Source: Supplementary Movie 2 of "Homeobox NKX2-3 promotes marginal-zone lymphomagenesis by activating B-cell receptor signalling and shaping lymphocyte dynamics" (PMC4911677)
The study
The authors made transgenic mice expressing the human homeobox protein NKX2-3 in lymphocytes and compare their B cells with wild-type (WT) B cells at several ages.

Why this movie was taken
It belongs to a series at different ages, with and without chemokine. Here splenic B cells from 12-month-old mice, WT and NKX2-3 transgenic, were mixed 1:1 and placed on an artificial planar lipid bilayer containing the adhesion molecule ICAM-1; the caption mentions no chemokine. Left panel: DIC, showing cell shape. Right panel: interference reflection microscopy (IRM, teal), showing where cells contact the membrane. Dots and trailing lines ("dragon tails") mark tracked cells: red, WT (SNARF-1-labelled); green, transgenic (CFSE-labelled). Confocal microscope, 40x oil objective. Methods give one image every 8 s for 15 min; the caption says 15 min and 3 frames/sec (possibly playback speed). The file has only 35 frames, so the real time covered is uncertain. No clock or scale bar is visible in the two frames supplied.

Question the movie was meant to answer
How do WT and transgenic B cells compare in shape, membrane contact and movement on ICAM-1?

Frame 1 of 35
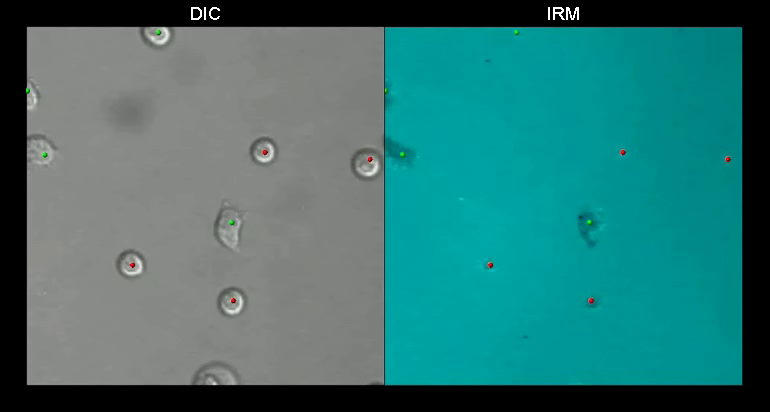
This assay tests how readily a B cell grips and crawls on the integrin ligand that it meets on endothelium and stromal cells. The bilayer supplies ICAM-1, whose receptor on B cells is LFA-1. In resting lymphocytes, integrins are known to be kept inactive; chemokine or antigen-receptor signals activate them from inside through Rap1 and talin, coupling them to actin so the cell can spread and pull itself along [PMC2931690]. With no chemokine mentioned, the comparison probably asks whether NKX2-3 B cells engage ICAM-1 without that added cue.

The genotypes already differ. The four tracked WT cells are round and have little or no IRM footprint, at most a small dark patch under the lowest one, so they are resting on the bilayer with little close contact. The central transgenic cell is elongated, with fine projections at one end and a tapered other end, and its broad, uneven dark footprint shows membrane held close to the bilayer. A second transgenic cell, cut off by the field edge, is also spread and attached. The response is not uniform, as another transgenic cell, at the top border, is round with no clear footprint. Adhesion here could reflect active LFA-1, more integrin, prior activation, or a different B-cell subset: normal marginal zone B cells adhere to ICAM-1 more than follicular B cells and crawl on it spontaneously [PMC5741619]. Migration cannot be judged yet.

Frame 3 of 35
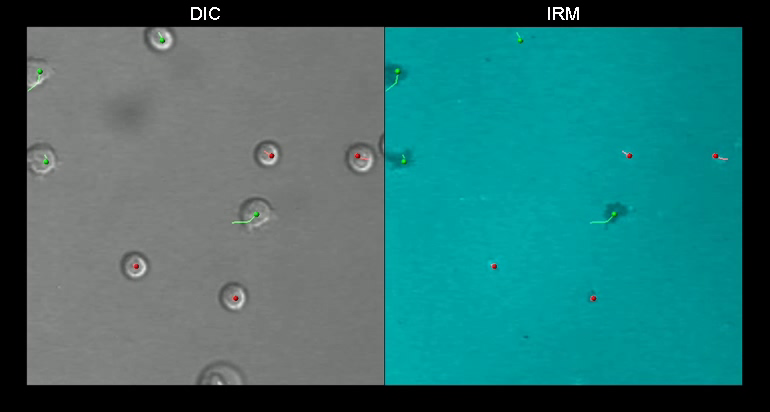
The central transgenic B cell is now crawling, so its contact with ICAM-1 can support traction as well as hold it in place. It travels about one cell diameter and turns slightly on the way. Midway, a bright IRM fringe borders its leading side, probably a ruffle of membrane held off the bilayer. The dark footprint then occupies that side and the bilayer behind is cleared, so new contact forms in front as old contact is released. Actin-driven protrusion, LFA-1 turnover and myosin contraction probably drive this cycle, and the cell shortens from its elongated form as it goes.

A further transgenic cell, barely in view before, also crawls in from the field edge with its footprint. Its attached neighbour hardly advances, so adhesion does not guarantee migration. The WT cells stay round with almost no footprint; their short, differently directed shifts are probably passive rocking or drift, as may be that of the round transgenic cell.

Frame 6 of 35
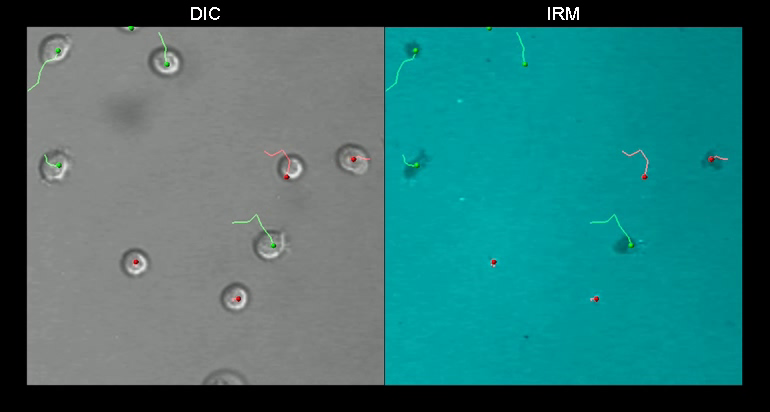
Contact with ICAM-1 is being switched on and off within single cells, and it is not exclusive to the transgenic genotype. The WT cell near the field border, round and without a footprint before, develops a dark contact that broadens as its outline becomes irregular, so it is attaching and spreading. Without added chemokine, local LFA-1 clustering or prior activation could have triggered this.

The central transgenic cell turns sharply. Its footprint nearly disappears at the turn, then rebuilds and moves to the other side of the cell, while bright fringes and a DIC projection mark raised membrane opposite. It probably releases most of its integrin bonds and re-polarises its actin before gripping again. The transgenic cell entering from the corner keeps crawling on its contact, whereas its attached neighbour advances only slightly.

A WT cell and the round transgenic cell each travel about a cell diameter without a clear footprint. Rolling or drift is likely, though two WT cells stay put, so tiny transient contacts remain possible.

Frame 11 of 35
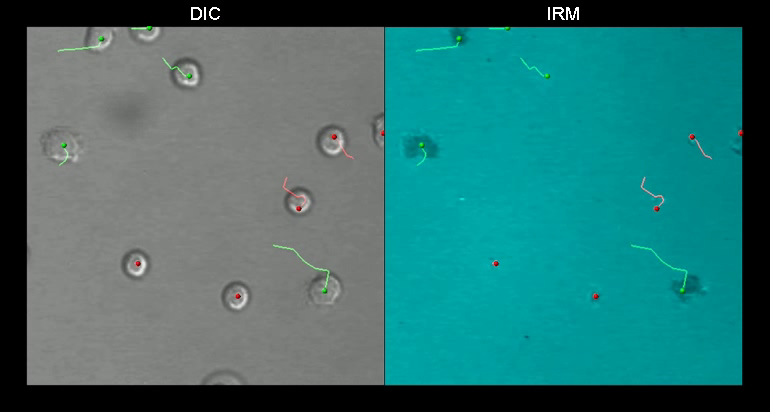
The transgenic B cells sustain contact with ICAM-1, but they use it in different ways. The central cell advances about two cell diameters and then turns sharply. This time it keeps a ragged, reshaping footprint throughout, with bright fringes of raised membrane at its margin, so steering does not require near-complete detachment. The corner cell also crawls steadily, elongating on its contact before it reaches the field edge. Their attached neighbour instead flattens: its patchy footprint widens to underlie most of the cell, its border becomes ruffled, and it curves through less than a diameter. Protrusion on several sides without a dominant front, or slow integrin release, probably favours spreading over travel.

The WT cell that had attached loses its footprint within a few frames, so its adhesion was transient; too few LFA-1 bonds may have been stabilised. It nevertheless shifts about one diameter as it lets go, briefly elongated and then rounder, so it may be carried on contacts too small to see or simply float free. Another WT cell entering at that border does have a dark contact, so WT adhesion is not absent. The other WT cells and the round transgenic cell remain without clear footprints, as does a second round transgenic cell edging in beside it, and their movement still looks passive.

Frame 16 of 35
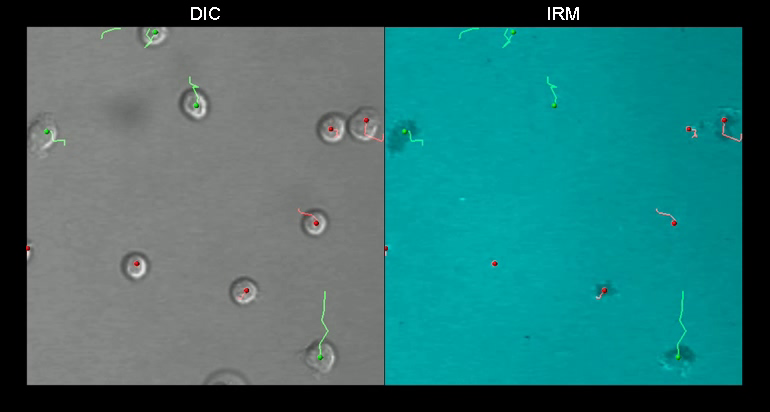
WT B cells can also grip ICAM-1 and crawl, so the genotypes differ in degree rather than by an absolute block. The WT cell entering at the field border spreads on a dark, fringed footprint and advances most of a diameter until it abuts its neighbour. That neighbour, which had detached earlier, regains a ragged contact, then loses it and rounds up without getting far. Its LFA-1 can evidently engage repeatedly, but probably too few bonds become tied to actin to hold. The lowest WT cell makes a small patch that comes and goes, too limited so far to support travel.

The central transgenic cell covers over two diameters on a fairly straight course, although its footprint shrinks almost to nothing midway and then rebuilds with raised fringes ahead. Near-complete release therefore accompanies forward steps as well as turns, probably as part of a grip-and-release cycle. The spread transgenic cell keeps its broad contact and continues to curve: having crawled into the field and then along its edge, it now heads back out, moving slightly faster than before. The remaining footprint-free cells of both genotypes still look passive.

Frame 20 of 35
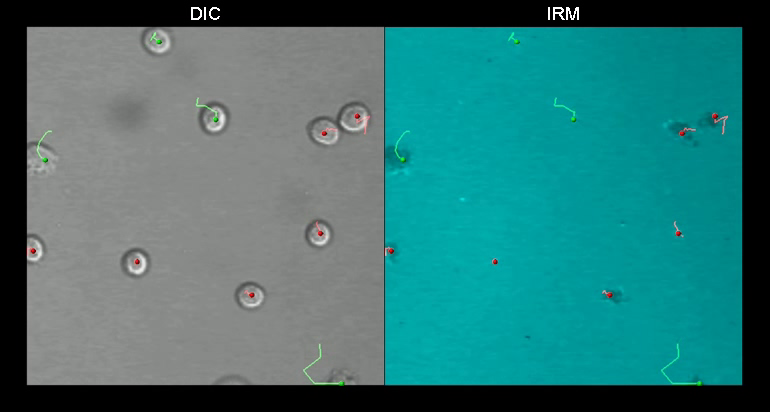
WT B cells keep re-engaging ICAM-1, but mostly convert that grip into spreading rather than travel. The WT cell that had rounded up rebuilds a patch under itself, which by now is broad, ragged and fringed on the side away from its neighbour, and the cell becomes oval. This is at least its third attachment, which suggests that its LFA-1 can be activated but the bonds turn over quickly. Its WT neighbour shifts its footprint toward it, briefly extends a pointed process, then draws back, so it reverses with little net progress. Their touching could have helped trigger adhesion, but one pair cannot show this. The lowest WT cell's patch shrinks and then regrows with hardly any movement, while another WT cell entering at the opposite border carries a small contact.

The spread transgenic cell advances about one diameter on its broad footprint and bends round at the field edge to head back in, nearly completing a circle that it has been tracing in one rotational sense since early in the movie. A steady bias in where actin pushes, with contact never released, would give such a path. The formerly central transgenic cell turns again at the field edge and is largely lost from view. Two round transgenic cells still show no clear footprint, so responsiveness remains mixed.

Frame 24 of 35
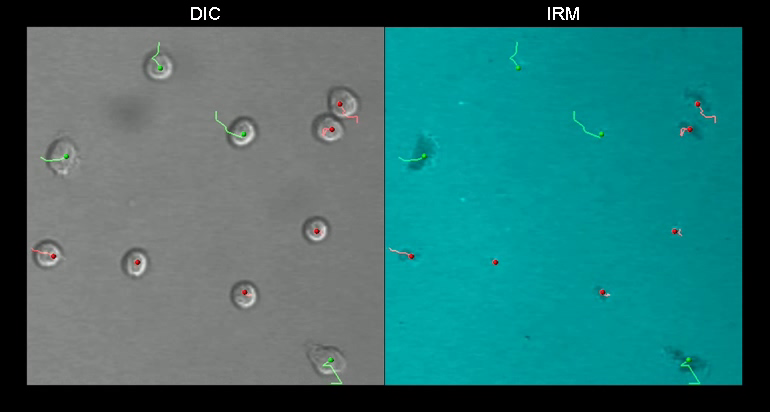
The transgenic B cells keep renewing their grip through turns, while WT cells again turn theirs over faster. The formerly central transgenic cell comes back into view with bright fringes of raised membrane at its inner margin, then becomes elongated over a footprint with a separate patch under one drawn-out end. That end points along its earlier course, while the cell's centre has begun to shift the other way. The patch could therefore be new adhesion under a front or an attachment left behind, and its position alone does not say which. The other spread transgenic cell travels about two-thirds of a diameter, its ragged contact becoming more elongated.

The WT cell entering nearby broadens its footprint and becomes irregular as it advances, then shrinks the contact and rounds up. In the touching WT pair, one pivots around its neighbour on a moving footprint; the other loses much of its contact and rebuilds it within a frame before it shrinks again. The lowest WT cell's patch disappears, then faintly returns.

Both round transgenic cells move about a diameter without visible contact while two footprint-free WT cells barely shift. That weakens the simple uniform-drift explanation; weak, undetected contacts may hold some cells or move others.

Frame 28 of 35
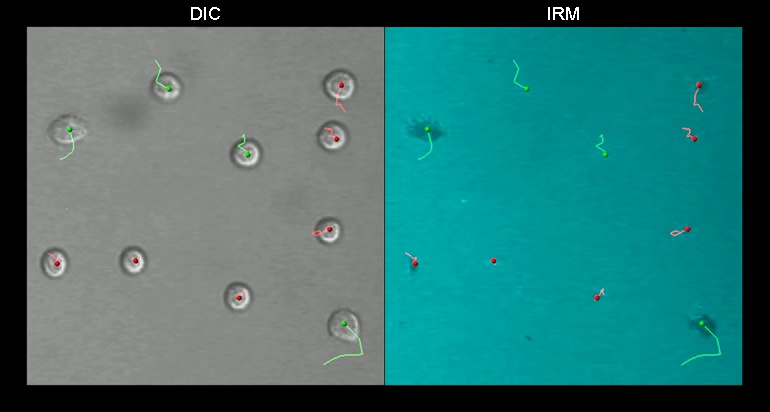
Transgenic B cells keep traction through repeated changes of direction, while WT cells largely let go. The transgenic cell that had stretched out withdraws that end and loses the patch beneath it, then crawls the other way and curves round on a compact footprint. The patch was thus an abandoned front or a trailing attachment. The other spread transgenic cell turns while it travels, and its broad contact moves with it by most of a diameter, changing shape as it goes. Old bonds must be given up at one margin as new ones form at another, probably under actin protrusion that keeps shifting to one side.

The touching WT pair separates. One cell loses its contact early and stays round; the other crawls away on a dark, fringed footprint, then largely releases it and rounds up. The lowest WT cell's patch enlarges, then vanishes. A previously footprint-free WT cell briefly forms a small patch before shifting, supporting weak, intermittent engagement. The WT cell near the opposite border keeps a small contact but barely advances. Both round transgenic cells zigzag without visible footprints, so NKX2-3 expression does not ensure adhesion.

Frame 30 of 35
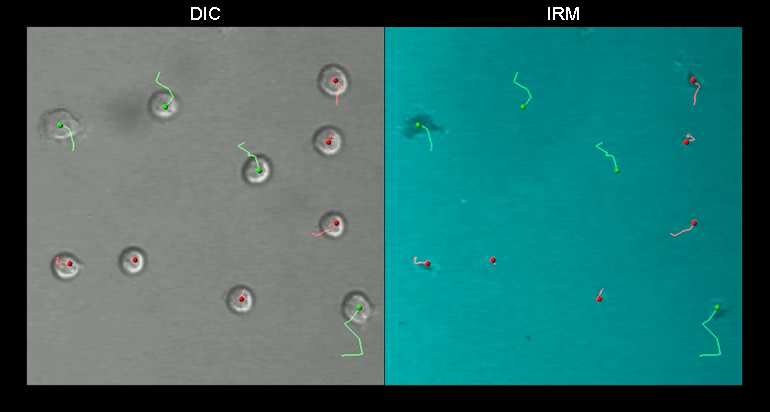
The smaller transgenic B cell loosens its grip to turn, and this time releases most of its contact before the new course is set. Its broad footprint collapses to a small patch as the cell becomes diamond-shaped and extends a projection; it then veers off its earlier path, rounder, on faint, off-centre contact. Most LFA-1 bonds were probably released while actin protrusion chose a new side. The other spread transgenic cell turns without letting go: it continues its steady curve back toward the field edge at its usual pace, about a third of a diameter, with a large ragged footprint and ruffled margin throughout. Turning therefore can go either with release or with continuous contact.

WT grip is also renewed. The uppermost WT cell, which had nearly let go, becomes oval, then rounds again over a compact patch with faint fringes beside it. The WT cell near the opposite border shifts about half a diameter and becomes irregular on a small contact, so limited adhesion may suffice for slow crawling. Both round transgenic cells still move without visible footprints, while one footprint-free WT cell stays put.

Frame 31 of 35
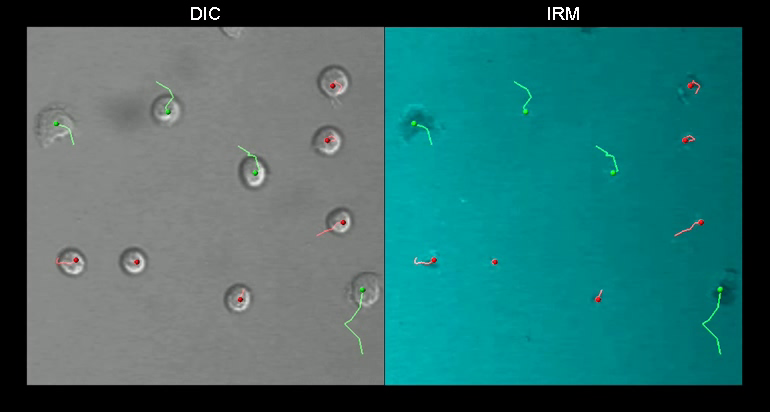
The smaller transgenic B cell re-grips ICAM-1 almost at once after its turn. Within one frame its faint, off-centre contact becomes a broad dark footprint, with a separate patch ahead on the new course, while the cell flattens, ruffles along one side and advances about half a diameter. Its loss of grip was therefore a brief phase of steering; LFA-1 probably stayed ready to bind as actin pushed fresh membrane onto the bilayer. Whether the forward patch becomes a lasting front cannot be told yet.

The other spread transgenic cell hardly travels but fans out a ruffled margin toward the field edge over its broad contact, so protrusion is still outpacing translocation.

In the uppermost WT cell, the raised-membrane fringes switch to the opposite side, where a small projection appears, but the body stays round with little displacement. The WT cell near the opposite border rounds up as its contact fades. An untracked cell enters with a dark contact; its genotype is unknown.

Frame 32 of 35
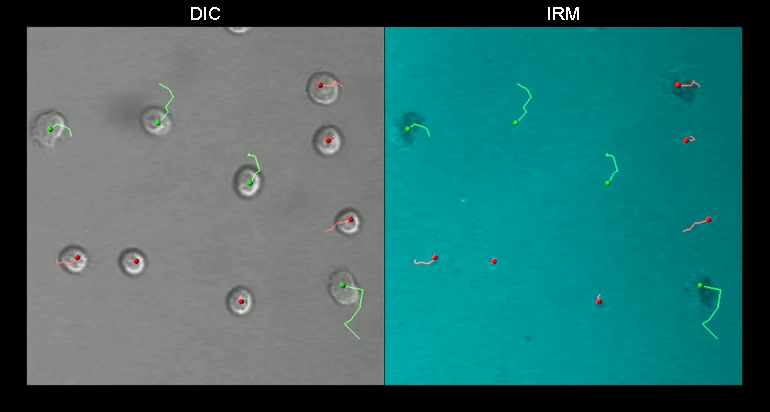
The smaller transgenic B cell turns sharply again and crawls off to the side where it had ruffled, covering more than half a diameter in one frame. The separate patch that lay ahead on its former course is gone, so it never became a lasting front. Ruffling, probably actin-driven, predicted direction better than existing contact. This time the cell keeps a ragged footprint under its middle and rear, so the turn does not need near-complete release. The other spread transgenic cell also shifts slightly toward its ruffled margin, while its footprint narrows and fringes remain on that side.

The uppermost WT cell re-grips: its small contact becomes a broader dark patch as it flattens and moves about a third of a diameter, retracting its projection. Its LFA-1 can still engage after repeated losses. The WT cell near the opposite border has almost lost its contact.

Both round transgenic cells shift the same way without clear footprints, while a footprint-free WT cell moves differently, so uniform drift alone does not explain these movements.

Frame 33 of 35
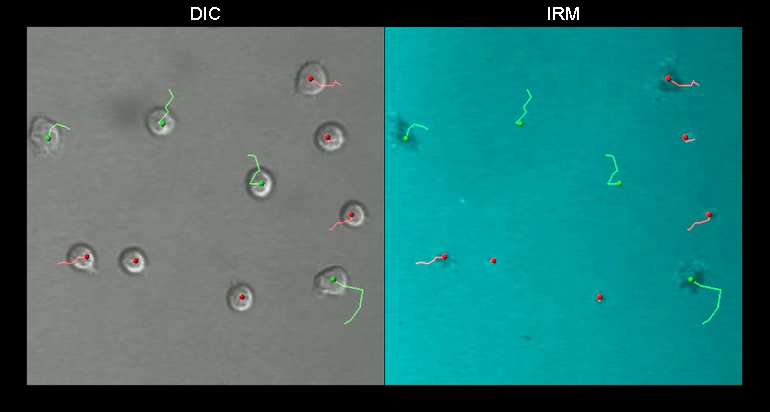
The uppermost WT B cell turns its renewed grip into travel. It advances about a third of a diameter along its recent course as its body enlarges and becomes less round. A compact dark footprint stays beneath it, while bright fringes of raised membrane lie mainly along one flank rather than squarely ahead. Actin is probably lifting and extending that flank while LFA-1 holds beneath the body, so the fringes alone do not mark the front. Sustained crawling is therefore within WT reach, at least briefly.

The smaller transgenic cell keeps its new course, moving about a third of a diameter. Its footprint, previously under the middle and rear, now radiates raggedly beneath the advancing body, while its outline widens and ruffles on one side. New bonds are probably replacing those left behind. The other spread transgenic cell narrows and shifts along its elongating contact, bending away from the field edge again in the same rotational sense as before.

The WT cell near the opposite border extends a short projection and regains a faint contact. One round transgenic cell moves sideways without a footprint.

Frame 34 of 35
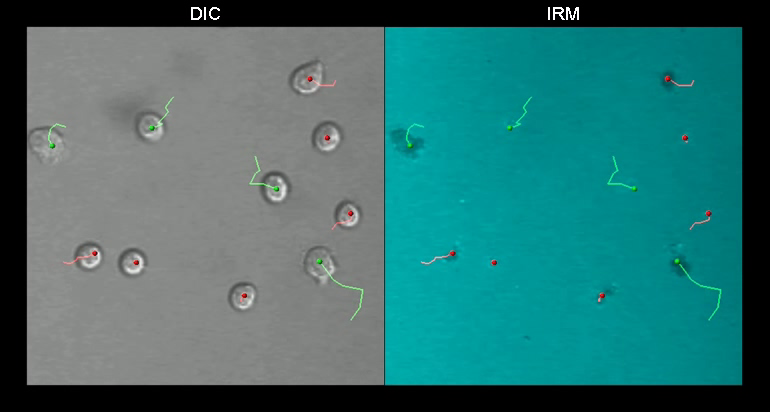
The smaller transgenic B cell moves faster as its contact tightens, covering more than half a diameter and veering away from its previous heading. Its radiating footprint becomes compact, with raised membrane fringes ahead and a small tail trailing toward the old position. This polarity suggests actin protrusion at the front, with myosin contraction and LFA-1 release drawing in the rear. The other spread transgenic cell flattens over a wider footprint while advancing only about a quarter of a diameter.

The uppermost WT cell pauses. Its contact shrinks and the fringes vanish, while the body draws out a point on the flank where those fringes had been, beside or behind its course. The point may be a protrusion that found too little grip, or a part of the cell being pulled in late; either way the cell gains no ground in this frame. The WT cell near the opposite border retracts its projection but advances slightly on a small contact, with a faint fringe ahead. The lowest WT cell rebuilds an off-centre patch with little travel.

The two round transgenic cells move in opposite directions without clear footprints, further evidence against uniform drift.

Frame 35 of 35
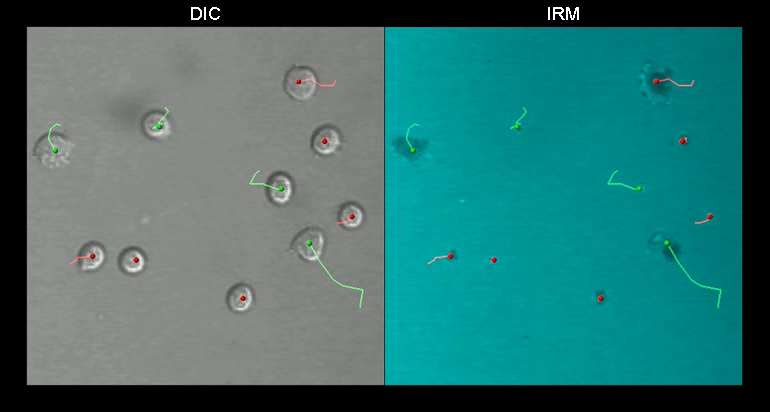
The uppermost WT B cell resumes after its one-frame pause. It flattens into a wider disc and moves about a third of a diameter further along its course, over an enlarged dark contact fringed by raised membrane, most strongly on its leading side. Actin is probably pushing membrane out broadly while LFA-1 re-engages ICAM-1 beneath the centre.

The smaller transgenic cell keeps its heading for more than half a diameter. Its tail has been drawn in, fringes lead and its dark contact lies behind them, fitting front protrusion with rear retraction. The other spread transgenic cell barely moves on its broad footprint.

The lowest WT cell's patch is now compact and beneath it, and the WT cell that had earlier attached and let go several times gains another tiny contact; neither travels far. Both round transgenic cells still lack footprints. Over the movie, two transgenic cells sustain adhesion best, but WT cells can engage too, and this small field cannot establish a genotype effect.

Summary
B cells crawl on ICAM-1 through a probable cycle: actin pushes membrane forward, LFA-1 grips, and myosin contraction and integrin release free the rear. The IRM footprint shows close contact, not LFA-1 activity itself. Elapsed time is uncertain: 34 intervals last about 4.5 min at 8 s each, or 15 min at about 26 s each. The fastest cell covers roughly half a diameter per frame; if a B cell is about 7 µm wide, 8 s would mean about 25 µm/min, so the longer interval seems likelier. Frames serve as the clock.

At frame 1 a central transgenic cell and one at the field edge were already spread on dark footprints, while most WT cells were round with little contact. The central cell crawled by frame 3, nearly released its contact at a turn (4) and again mid-run (13–14), slipped out of view around frames 18–20, and returned to crawl, let go, turn and re-grip (29–35). Its broadly spread neighbour moved at less than half that speed but never released, and traced about two full circles in one rotational sense, ending near its start. WT cells gripped repeatedly but usually let go, with brief crawling in frames 14–16 and 25–28. Late on, one WT cell re-gripped (32), paused (34) and spread further (35). Two round transgenic cells never showed a footprint.

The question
The movie answers partly. The most spread, ruffled and persistently attached cells are transgenic. A clear footprint lies under transgenic cells in about half of their appearances and under WT cells in about a quarter. The difference is one of degree: WT cells can spread and crawl (16, 28, 32–35), and both round transgenic cells lack a footprint throughout. Displacement is a poor measure. Those round cells move as much per frame as the best WT crawler, and one ends about six diameters from its start. Marks on the bilayer stay fixed and the cells' steps are unrelated, so stage drift is excluded; rocking with a slow flow is not.

In the companion movies, one field each, the same measure gives 17% for WT and 23% for transgenic cells at 6 months, and none against 48% at 18 months, when many transgenic cells are visibly larger. At 12 months with CXCL12 it is 43% against 57%. The direction is consistent, and the smaller gap with chemokine would fit WT cells lacking mainly the activating cue. With few cells and no replicate or no-ICAM-1 control, the movies cannot establish a genotype effect, its mechanism or an effect of age.

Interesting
The circling cell turned steadily through about 700° without losing contact, whereas the faster transgenic cell turned irregularly and sometimes let go. A fixed left–right bias in actin protrusion may steer a cell that cannot release. The path is clear, but this is one cell. Track many spread cells for turning bias, and image F-actin and the centrosome.

Footprint area did not predict speed. Within each of the two long-tracked spread transgenic cells, and within the best WT crawler, broad and small contacts came with similar steps, although the more broadly attached transgenic cell was the slower. Where bonds form and break may matter more than how many. Confidence is moderate; vary ICAM-1 density and follow contact gain and loss at each margin. Raised fringes were also an unreliable guide to direction, lying ahead of about half of the next steps in one transgenic cell and few in the other, although DIC ruffling did precede the turn at 31–32.

Transgenic cells are divided into gripping and footprint-free cells. They may differ in subset, NKX2-3 level or activation. Normal marginal zone B cells adhere to ICAM-1 more than follicular cells and crawl on it without flow [PMC5741619], so a shift in subset could mimic a direct effect. In splenic marginal zone lymphoma, aberrant NKX2-3 is reported to go with B-cell-receptor signalling and raised integrins and CXCR4 [PMC6966443], which would favour a direct one. The division is clear and its cause unknown. Sort by subset and transgene level, stain for active LFA-1, block LFA-1, and compare with ICAM-1-free bilayers.

